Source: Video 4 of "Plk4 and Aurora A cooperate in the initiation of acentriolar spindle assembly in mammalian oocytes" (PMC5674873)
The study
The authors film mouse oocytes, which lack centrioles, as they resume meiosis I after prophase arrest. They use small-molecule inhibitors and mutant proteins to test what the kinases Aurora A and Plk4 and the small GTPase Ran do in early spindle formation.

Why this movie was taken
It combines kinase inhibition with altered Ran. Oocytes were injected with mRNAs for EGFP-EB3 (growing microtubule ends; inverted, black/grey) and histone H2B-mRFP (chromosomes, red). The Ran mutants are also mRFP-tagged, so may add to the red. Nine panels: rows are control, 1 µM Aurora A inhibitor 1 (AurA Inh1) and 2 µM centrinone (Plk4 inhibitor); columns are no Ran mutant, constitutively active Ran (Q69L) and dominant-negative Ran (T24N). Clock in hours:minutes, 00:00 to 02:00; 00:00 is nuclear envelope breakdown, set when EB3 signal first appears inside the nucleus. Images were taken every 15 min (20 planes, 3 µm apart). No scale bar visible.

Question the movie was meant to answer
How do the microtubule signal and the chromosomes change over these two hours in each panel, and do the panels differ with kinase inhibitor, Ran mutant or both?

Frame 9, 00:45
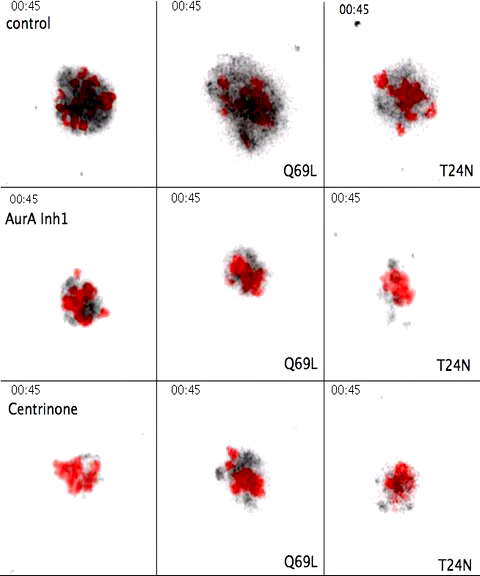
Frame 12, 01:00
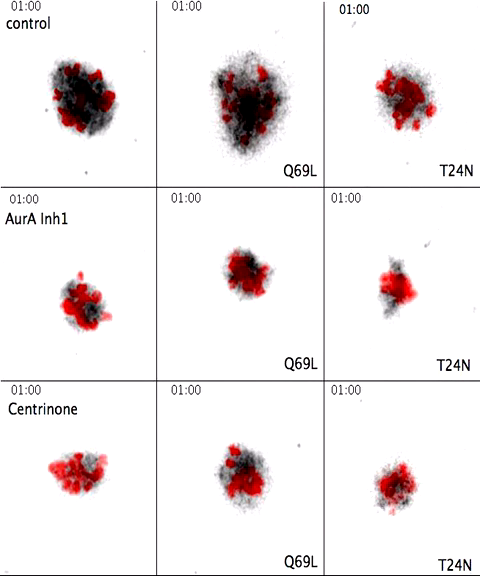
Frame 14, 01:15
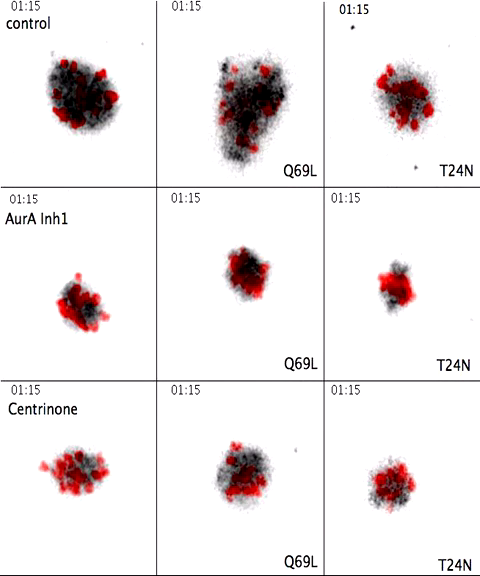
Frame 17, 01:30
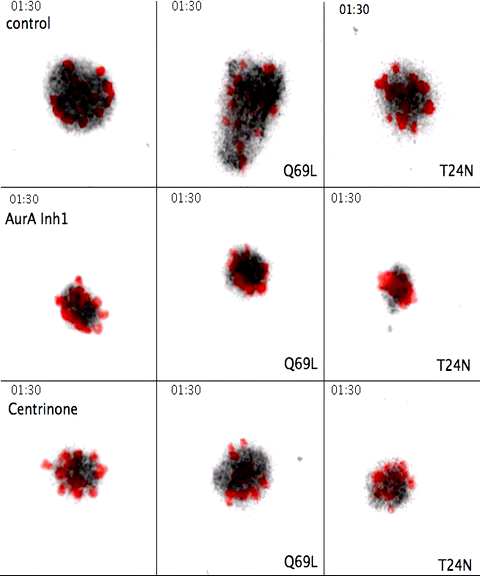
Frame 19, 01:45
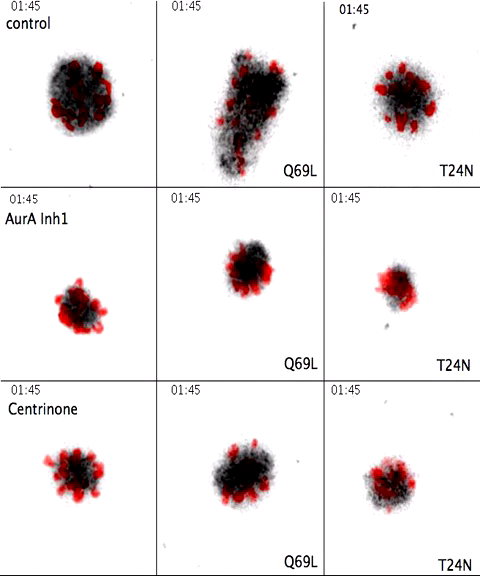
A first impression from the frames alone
Active Ran restores microtubule density but not array size under Aurora A inhibition. Seen: EB3 changes from a halo at 00:45 to a near-saturated core by 01:30-02:00, yet the array stays close to chromatin size and tightens at the end, while control and centrinone + Q69L arrays are much broader. Inference: Aurora A may set how far microtubules spread from chromatin (MTOC distribution, outward sliding, or stabilising factors such as TPX2 or TACC3) separately from how many grow. Alternatives are fewer but denser microtubules limited by compact chromatin, less mRNA expression, or display saturation.

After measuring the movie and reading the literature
Active Ran barely enlarges Aurora-inhibited egg spindles
In the filmed mouse eggs with the kinase Aurora A blocked, the early spindle stays small and becomes dense with or without active Ran, so the movie does not show that Ran is what restores density, and the paper already plots the small size.

First, the limit: the test this finding needs, unsaturated EB3 density and volume in several oocytes with matched Q69L, cannot be run. The movie shows one oocyte per condition with clipped grey levels.

The first reader proposed that active Ran (Q69L) restores microtubule density but not array size under Aurora A inhibition, so Aurora A would control spread separately from number. The visible part is right in 1 of 1 oocyte: mean EB3 grey rises from 103 at 00:45 to 200 at 02:00, while area ends at 1521 px against 4185 in control and 2719 in centrinone+Q69L. The final tightening is one step and depends on threshold; half-maximum area rises slightly.

The inference fails on the comparison left out. Aurora A inhibitor alone also thickens at nearly constant area (112 to 180), and between 01:00 and 02:00 density rises 1.49-fold without Q69L and 1.48-fold with it. Inhibitor alone in Video 2 reaches near-control grey in a small array (167 versus 172). So 2 of 2 such oocytes become dense without a Ran mutant.

One measurement went against me. Allowing for clipping, core density is 5-12% higher with Q69L until 01:45 and 22% higher at 02:00, where it passes control, although 74% of that core is clipped. Q69L may add some density; it is not what makes these arrays dense.

Nor is size especially resistant to Ran. By eye from Fig. 7, Q69L raises mean area about 1.28-fold with the Aurora A inhibitor and 1.14-fold with centrinone; Table S1 gives P=0.016 and 0.075 at 120 min. The displayed oocytes suggest the reverse (1.12 and 1.59).

The paper already shows this oocyte, plots the poor size rescue, and states a later microtubule increase with Q69L. Fixed alpha-tubulin confirms small arrays with inhibitor alone (Fig. S3). Smaller, fewer organising centres and less phospho-TACC3 are shown with inhibitor alone (Fig. 4); that they explain the Q69L array is untested. Aurka knockout oocytes also have small spindles (PMC8102010).

A remaining idea is that Aurora A-inhibited arrays thicken rather than spread. Slopes of area against total are 0.19 and 0.34 in two Video 4 oocytes, but 0.50 with T24N, 0.55 in Video 2, and 0.26 with centrinone in Video 1. It therefore did not repeat and was not specific. The finding is an ordinary reading of published data.

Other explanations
1. Aurora A sets spread separately from microtubule number, so Ran restores density but not size (about 8%). For: lowest log-log slopes of area against total EB3, 60-120 min, are AurA Inh1 0.19 and AurA Inh1+Q69L 0.34; the other 7 of 9 panels are 0.49-0.69, including AurA Inh1+T24N at 0.50. Clipping-corrected density is higher with Q69L. Against: slope is lowest without Q69L; Video 2 AurA Inh is 0.55, inside the ordinary range; Video 1 centrinone, Aurora A not targeted, is 0.26. Population area rises with Q69L.

2. Display saturation or per-panel contrast creates much of the apparent difference with Q69L (about 40% as a contributor, not exclusive). For: 23-49% of array pixels clipped at 02:00 in the six panels without T24N; scaling undocumented in what I read. Against: brightening is present before heavy clipping, 00:45-01:15, and clipping correction widens the difference.

3. Slower assembly, with size catching up later (about 10%). Without Q69L, Video 2 area grows 2393 -> 3583 px from 02:00 to 04:00, but is still 44% of that control (8121). With Q69L, untestable.

4. Compact chromatin limits the array. Compatible with footprint ratios; direction of cause cannot be separated. The paper reads chromosome expansion as driven by microtubules.

5. Unequal Q69L or EB3 expression: untestable here.

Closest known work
Nearest: PMC5674873 (source, opened): same experiment; plots area and states the late microtubule increase. What is left: separating EB3 density from area, one oocyte per condition, from clipped display data.
PMC8102010 (opened in passages): Aurka knockout mouse oocytes; shorter bipolar spindles (15.92 versus 29.54 um), volume 438.8 versus 1219 um3, some with a persistent small microtubule ball, unfragmented MTOCs, altered TACC3 localisation. Same: small array after Aurora A loss. Differs: genetic; no Ran mutant in what I read. Its fewer, larger MTOCs differ from the smaller MTOCs in source Fig. 4 G.
PMC2556383 (opened in passages): TPX2, a Ran target, controls microtubule assembly and, via TACC3 phosphorylation, pole integrity in mouse oocytes. Differs: no Aurora inhibitor with Q69L found.
PMC4501430 (abstract only): MTOC fragmentation in mouse oocytes.
PMC5814149 (abstract only): nucleation sets size and mass of Xenopus extract spindles.

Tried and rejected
Repeated frames: used only the 9 distinct time points. Threshold choice: five thresholds and half-maximum; smallness holds, final tightening does not. Focus or codec change at 02:00: Laplacian SD in the AurA+Q69L panel 12.9 -> 13.5, no general sharpening. Saturation: clipping-aware fit increased the Q69L density excess at 02:00 to 22%, against my first reading of a 4-12% difference; it assumes a normal grey distribution and is weak at 74% clipping. Chromatin convex hull: fails when dark EB3 hides red (control 469 px at 02:00); replaced by the combined footprint. Slope test in other movies: 10 panels measurable, VX-680 not (array too small); two early Video 1 centrinone areas (648 px) are label pixels and ignored. Areas not compared in absolute pixels across movies. Seven literature searches and one on extract (35) gave no other Aurora A inhibition plus Q69L oocyte study in titles or abstracts; weak evidence of absence.

